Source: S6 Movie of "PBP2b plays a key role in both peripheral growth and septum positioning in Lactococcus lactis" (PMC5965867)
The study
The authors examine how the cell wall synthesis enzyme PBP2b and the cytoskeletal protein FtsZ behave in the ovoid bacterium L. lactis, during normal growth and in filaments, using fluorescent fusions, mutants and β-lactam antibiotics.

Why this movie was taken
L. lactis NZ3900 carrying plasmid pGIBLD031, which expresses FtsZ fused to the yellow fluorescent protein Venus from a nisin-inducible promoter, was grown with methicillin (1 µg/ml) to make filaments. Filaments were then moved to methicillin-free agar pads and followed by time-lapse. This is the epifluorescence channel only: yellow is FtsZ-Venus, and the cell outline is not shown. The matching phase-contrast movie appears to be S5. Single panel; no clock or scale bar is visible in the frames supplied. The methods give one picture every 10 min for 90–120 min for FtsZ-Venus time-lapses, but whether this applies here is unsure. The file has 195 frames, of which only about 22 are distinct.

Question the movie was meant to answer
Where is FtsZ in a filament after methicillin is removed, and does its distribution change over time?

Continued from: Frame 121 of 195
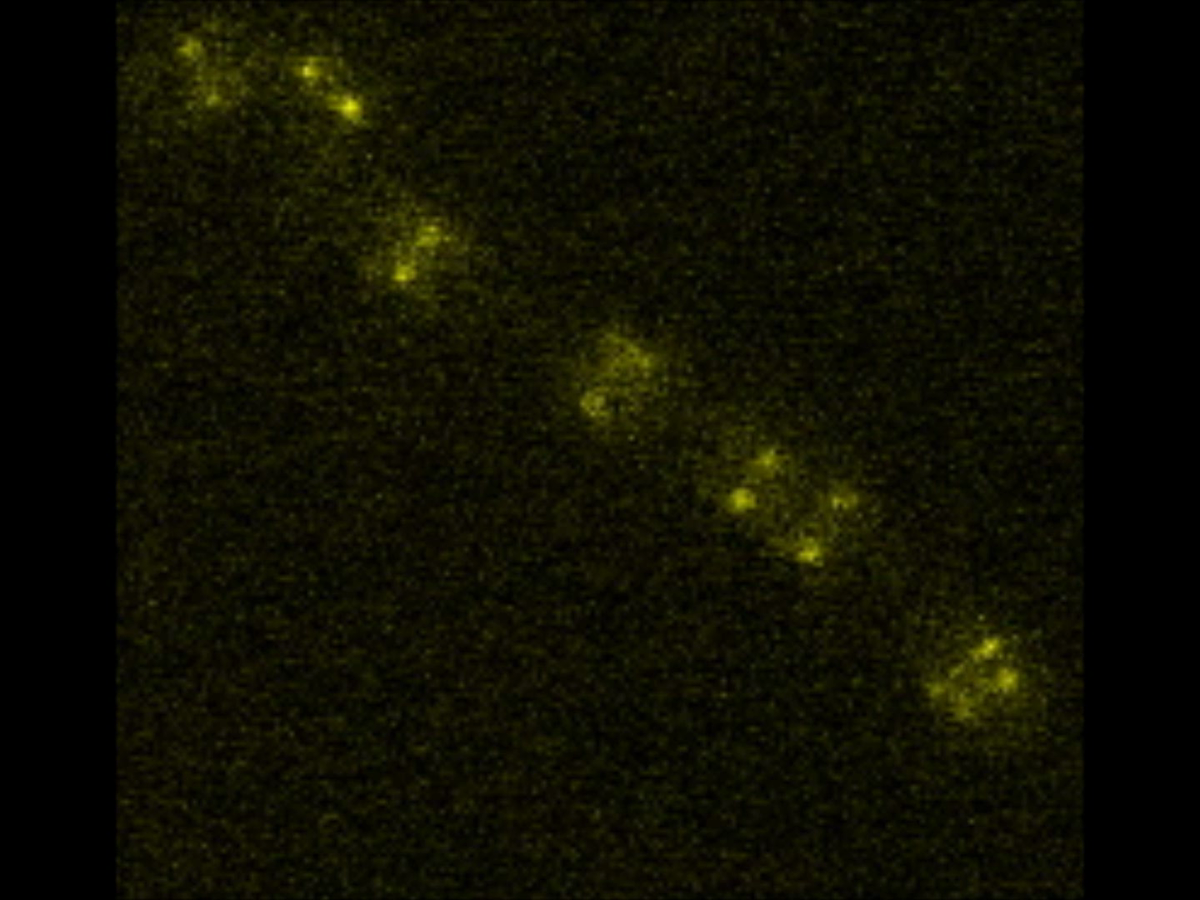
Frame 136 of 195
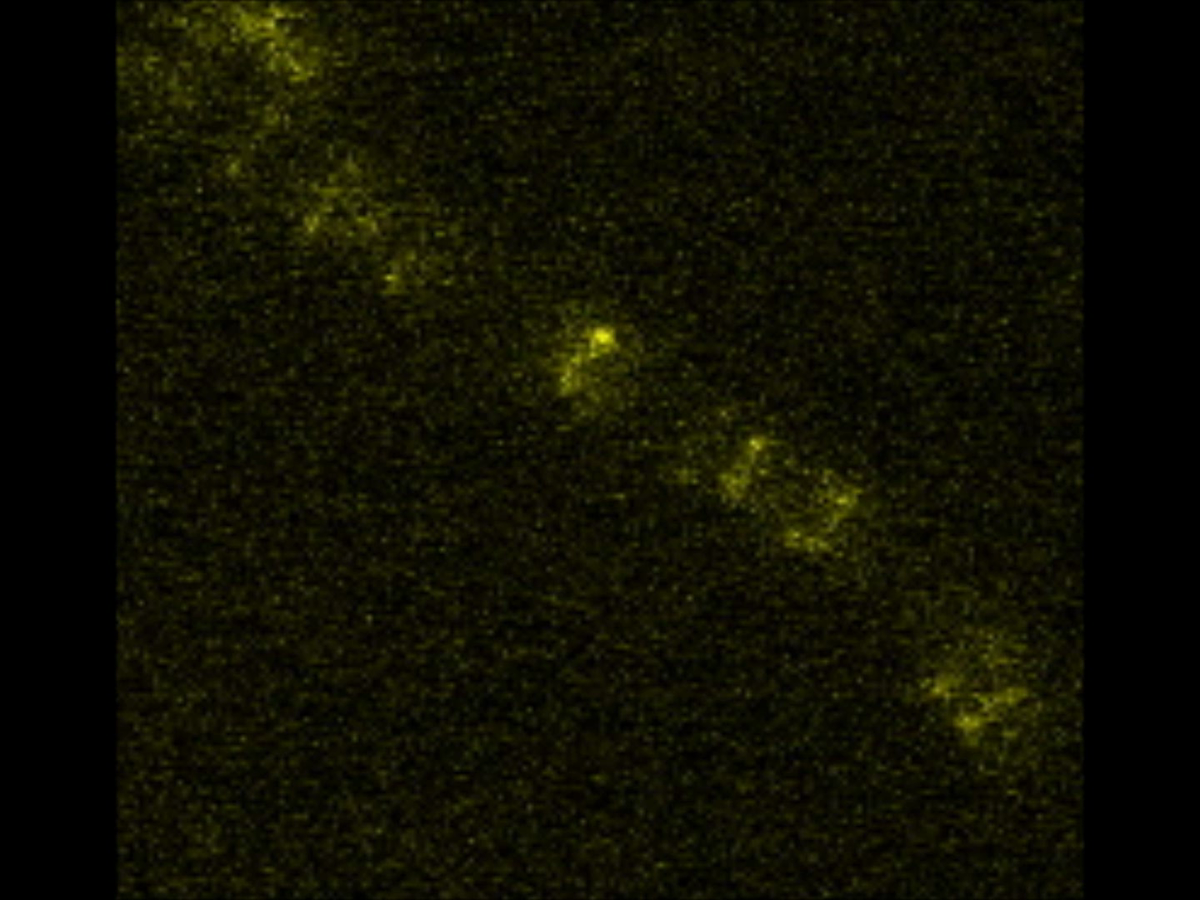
The filament is probably handing FtsZ over again, now at the inner site nearer the bent end. The ring that was drawing in there has lost its paired spots. FtsZ lies instead in a broad, faint patch toward the bent end and a small spot on the opposite side. In the matching phase-contrast movie a clear constriction lies between them, so they are probably two flanking sites beginning to load, although defocus blurs both.

Its counterpart has condensed from a wide haze into a compact bar with one strong focus, perhaps 15–25% narrower, so it may be starting to constrict later. In the other half, the older adjacent ring has gained a bar between its spots, which lie slightly closer together, with faint FtsZ on its inner side; a notch deepens there in phase contrast, so it is probably still constricting. The far end assembly keeps two bands, though the inner one is patchy. The outer band lies where the cell is notched in phase contrast, so the inner may be a new ring beside a constricting one.

The compact bar and the older adjacent ring are about 10% farther apart, consistent with continued growth, while rings near the bent end are blurred. Higher noise prevents comparing FtsZ amounts.

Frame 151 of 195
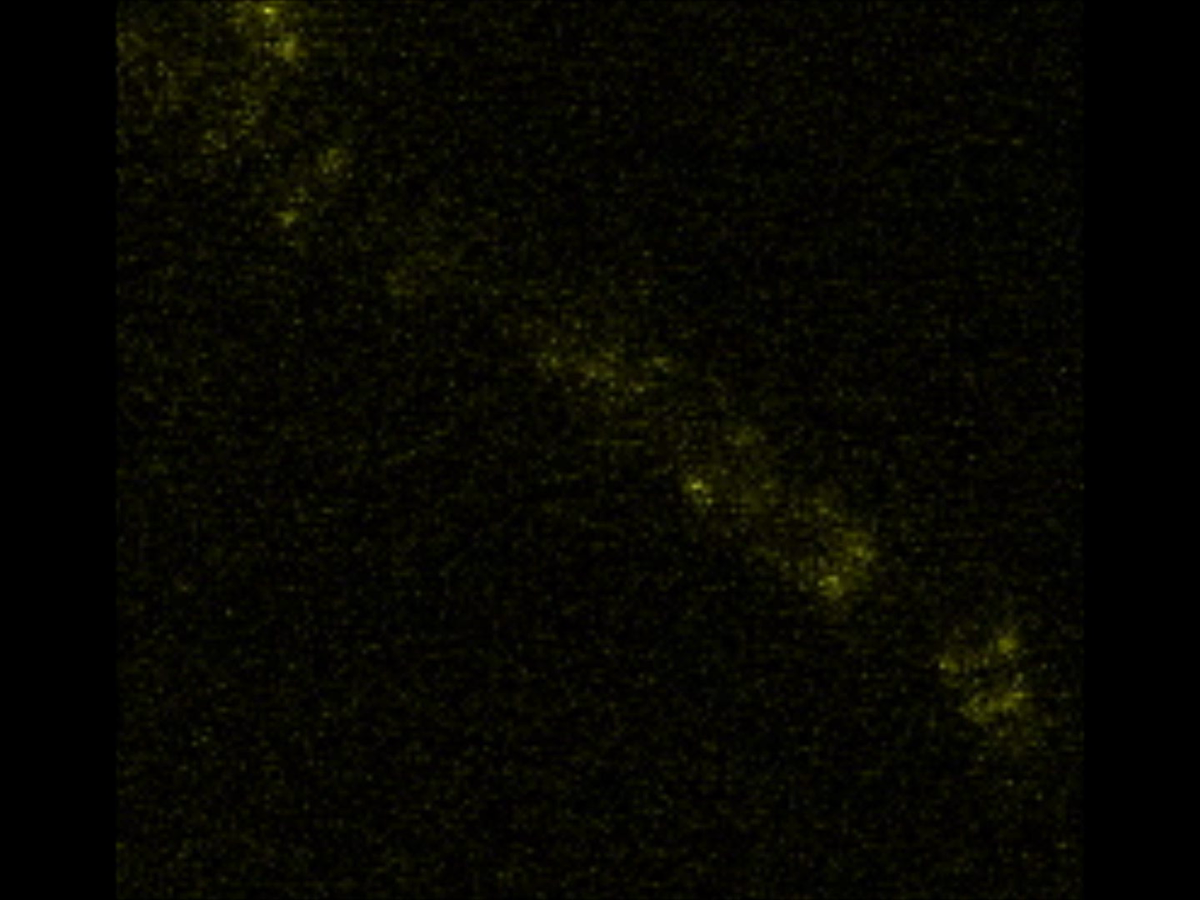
The filament is handing FtsZ over at several sites at once. At the inner site nearer the bent end, the broad outer patch has resolved into paired spots, as expected of a young Z-ring, while FtsZ across the old site stays faint. This favours two flanking sites, with the outer loading first; the neck between them is nearly pinched through in the matching phase-contrast movie. The compact bar has lost its crosswise form, leaving faint FtsZ strung along the axis. Its ring has probably disassembled and released FtsZ toward both sides, although intermediate steps were not captured.

In the other half, the older adjacent ring has faded to haze at a deepening constriction, and the faint FtsZ on its inner side now forms paired spots, so that was a site being prepared. The neighbouring ring on the outer side lies about 10% farther from the constriction than before, a shift growth can explain. It has not been replaced: it sits at a fresh notch in the cell, so it is probably beginning to constrict in its turn. The two bands of the far end assembly have moved farther apart, strengthening the case for separate rings. Dimmer signal overall prevents comparing FtsZ amounts.

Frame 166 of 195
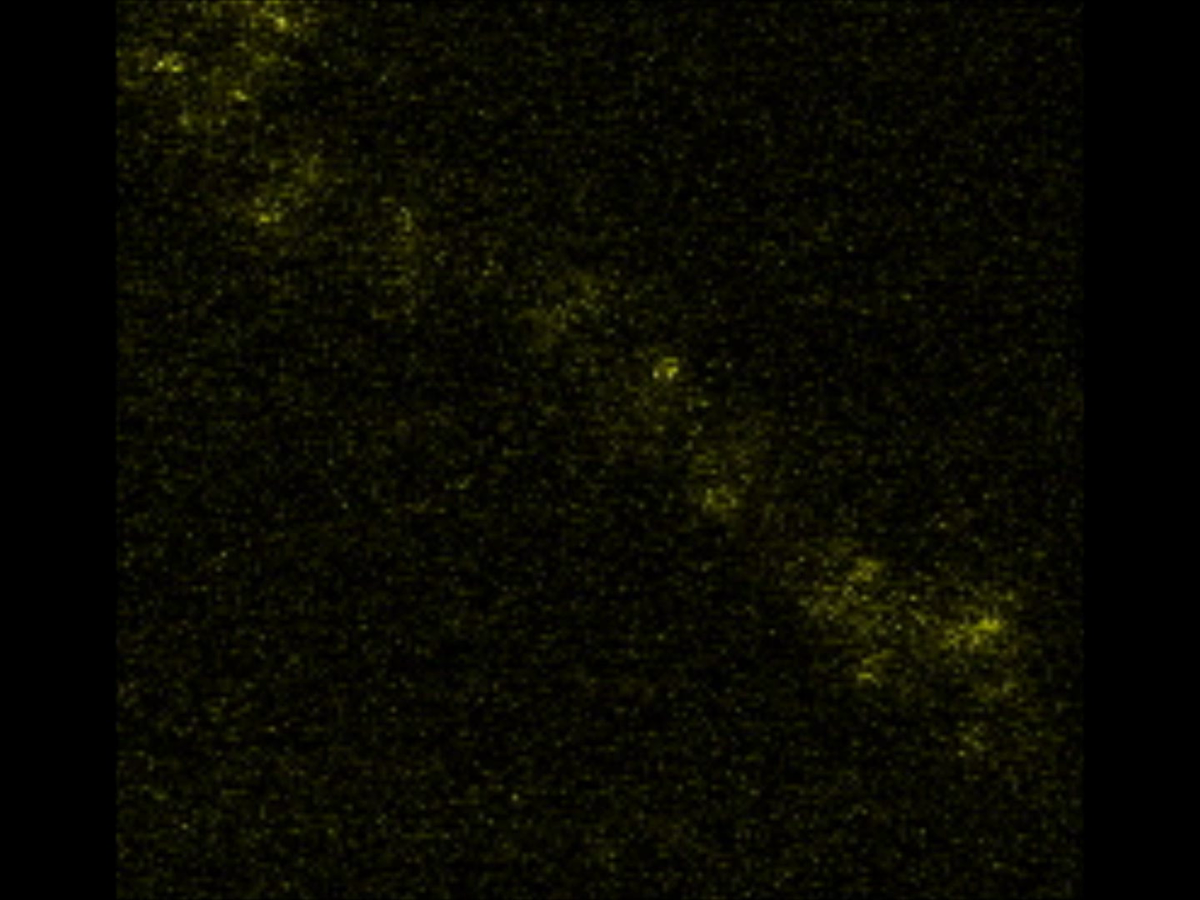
The filament is completing the handover at several sites. Beside the former compact bar, the axial string of FtsZ has separated into a faint crosswise band toward the bent end and a compact focus with haze on the other side. This supports release from the old ring to flanking sites, though neither yet has clear paired spots. At the next old site toward the bent end, the outer flanking ring has filled in from paired spots to a broad bar, and the inner spot has spread into a faint arc. FtsZ therefore probably loaded both flanks there, outer first.

In the other half, the newly paired site has blurred to a patch with one spot, perhaps tilting. Its outer neighbour has been replaced: FtsZ now lies as haze and spots too far apart along the cell to be the edges of one ring. In the matching phase-contrast movie a constriction lies between them, so that ring has probably passed FtsZ to both daughters. In the end cell, the outer band, at the narrowing neck, is now faint and most FtsZ lies in the inner band, which fits transfer from a constricting ring to its inner neighbour. This band now lies closer to the adjacent cell because the end cell has folded back beside it, so the chain is pivoting there as it grows.

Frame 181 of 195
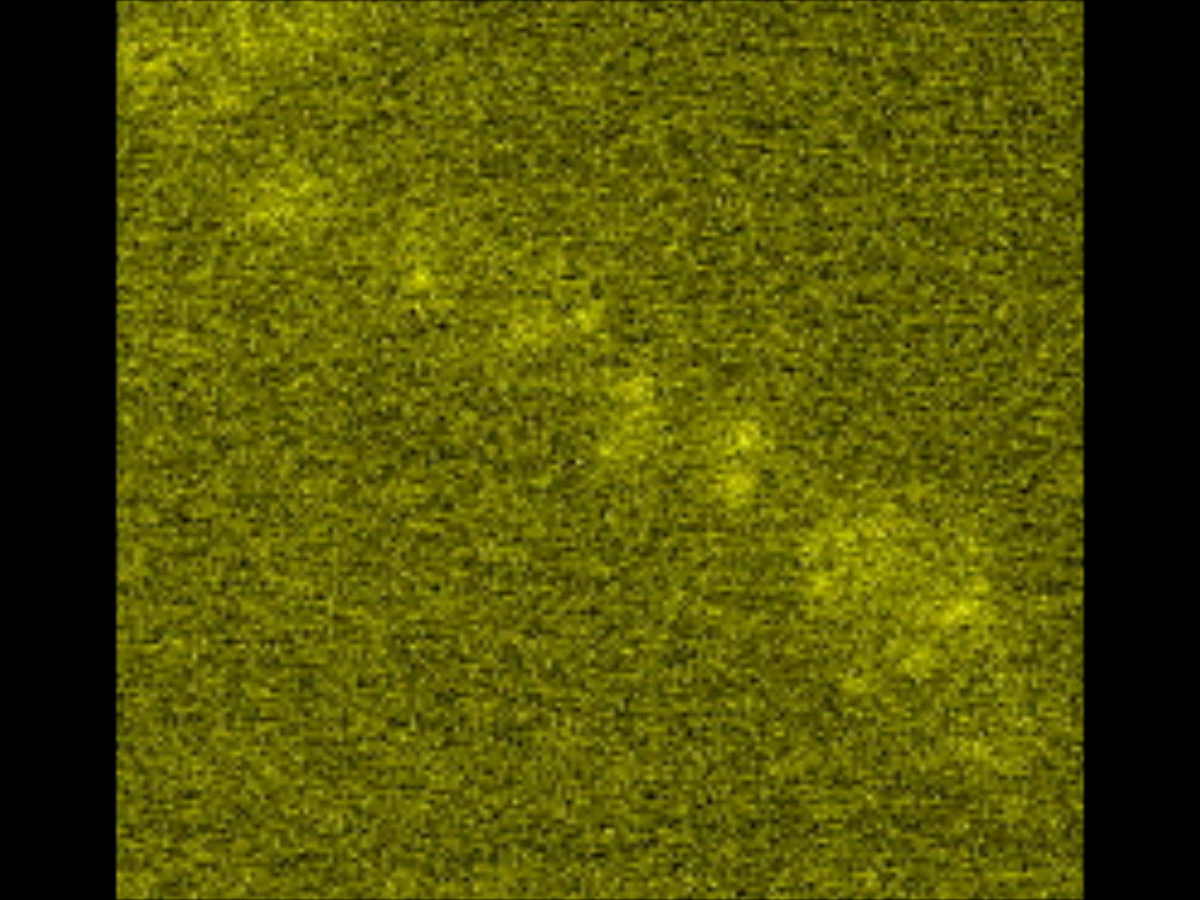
The filament is consolidating FtsZ on both sides of the former compact bar. The compact focus with haze has spread into a crosswise band, and the band toward the bent end now holds two faint spots. This strengthens the case that FtsZ from the old ring, or a shared cytoplasmic pool, is loading at both flanking sites. The two sites have not moved apart, so this interval adds no evidence of elongation there.

In the other half, the patch beside the faded older ring again shows paired spots, so its earlier blurring was probably tilt or defocus rather than disassembly. Toward that end, FtsZ forms broad haze and an oblique row of spots. Daughters may be pivoting or new rings assembling, but I cannot match each spot to an earlier ring. The far end band persists only faintly.

At the bent end, FtsZ remains near the recent flanking sites, but its ring shapes are less clear. The much higher background prevents reading this as FtsZ loss or constriction.

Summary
FtsZ forms a ring under the membrane that directs wall synthesis and septation, then is reused at the next sites. After methicillin removal, this filament ran repeated handovers of FtsZ while still growing. At frame 1, FtsZ-Venus sat at three sites. By frame 46 the signal at these sites was narrowing or fading as new rings formed beside the two outer ones, and by frame 61 the old sites had lost it; the matching phase-contrast movie (S5) shows the cell pinching at all three. From frame 76, two inner rings, a late end ring and a second ring beside an older one joined, giving an out-of-step series. A second-generation ring collapsed at frame 91, beside its already assembled replacement. The chain folded near one end at frames 91–121. More sites handed over FtsZ between frames 136 and 166. By frame 181, high background blurred most rings. The file holds 13 distinct pictures, each repeated; if they were taken 10 min apart, the movie spans about 2 h.

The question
FtsZ lies at discrete, mostly crosswise sites along the filament, and its distribution changes. Three accumulations (frame 1) give way to new rings beside the outer two (frames 46–61), then to about seven sites (frames 76–106), while older rings narrow or fade. The movie shows this early redistribution clearly, but answers the whole question only partly. Late handovers (frames 136–181) are hard to match because of noise, focus and tilt, although S5 places several old rings at constrictions with FtsZ on both sides. FtsZ loss cannot be equated with septum closure: S5 shows some necks still wide when FtsZ has gone. Without a filament kept in methicillin, the changes cannot be attributed to its removal; untreated cells (S2) also form paired rings that move apart.

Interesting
1. Sites in one filament divide out of step. The three original sites pinch almost together, but later one ring collapses at frame 91 while others stay wide. Site age or chromosome segregation may set the timing, or closed septa may isolate compartments. The asynchrony is fairly certain, its cause unknown. Imaging FtsZ with a nucleoid and membrane dye would test this.

2. Flanking sites load unequally. In the first handover the inner ring near one end was assembled by frame 46, its outer partner only by frame 76; at a later site the outer formed first (frames 151–166). Length alone does not explain the first delay: the opposite end daughter was shorter in S5 yet formed its ring earlier. FtsZ supply or chromosome position may matter. The first case is fairly secure, the later one could be defocus. Z-stacks of many sites, scored against daughter length, would test it.

3. FtsZ leaves a site before the neck is visibly pinched, and the chain bends there. The ring lost between frames 91 and 106 left a neck about two-thirds of the cell's width in S5, already kinked, while the end daughter pivoted at an older, deeply pinched site. Neighbouring rings turned by up to about 40° between pictures. The rotation is clear; whether the newer bend marks an internally closed septum or buckling of unfinished wall is open. Membrane staining and photobleaching of a cytoplasmic reporter would test closure. AcmA contributes to cell separation in *L. lactis* (PMC3738550), so an *acmA* mutant would test whether wall cleavage allows pivoting.

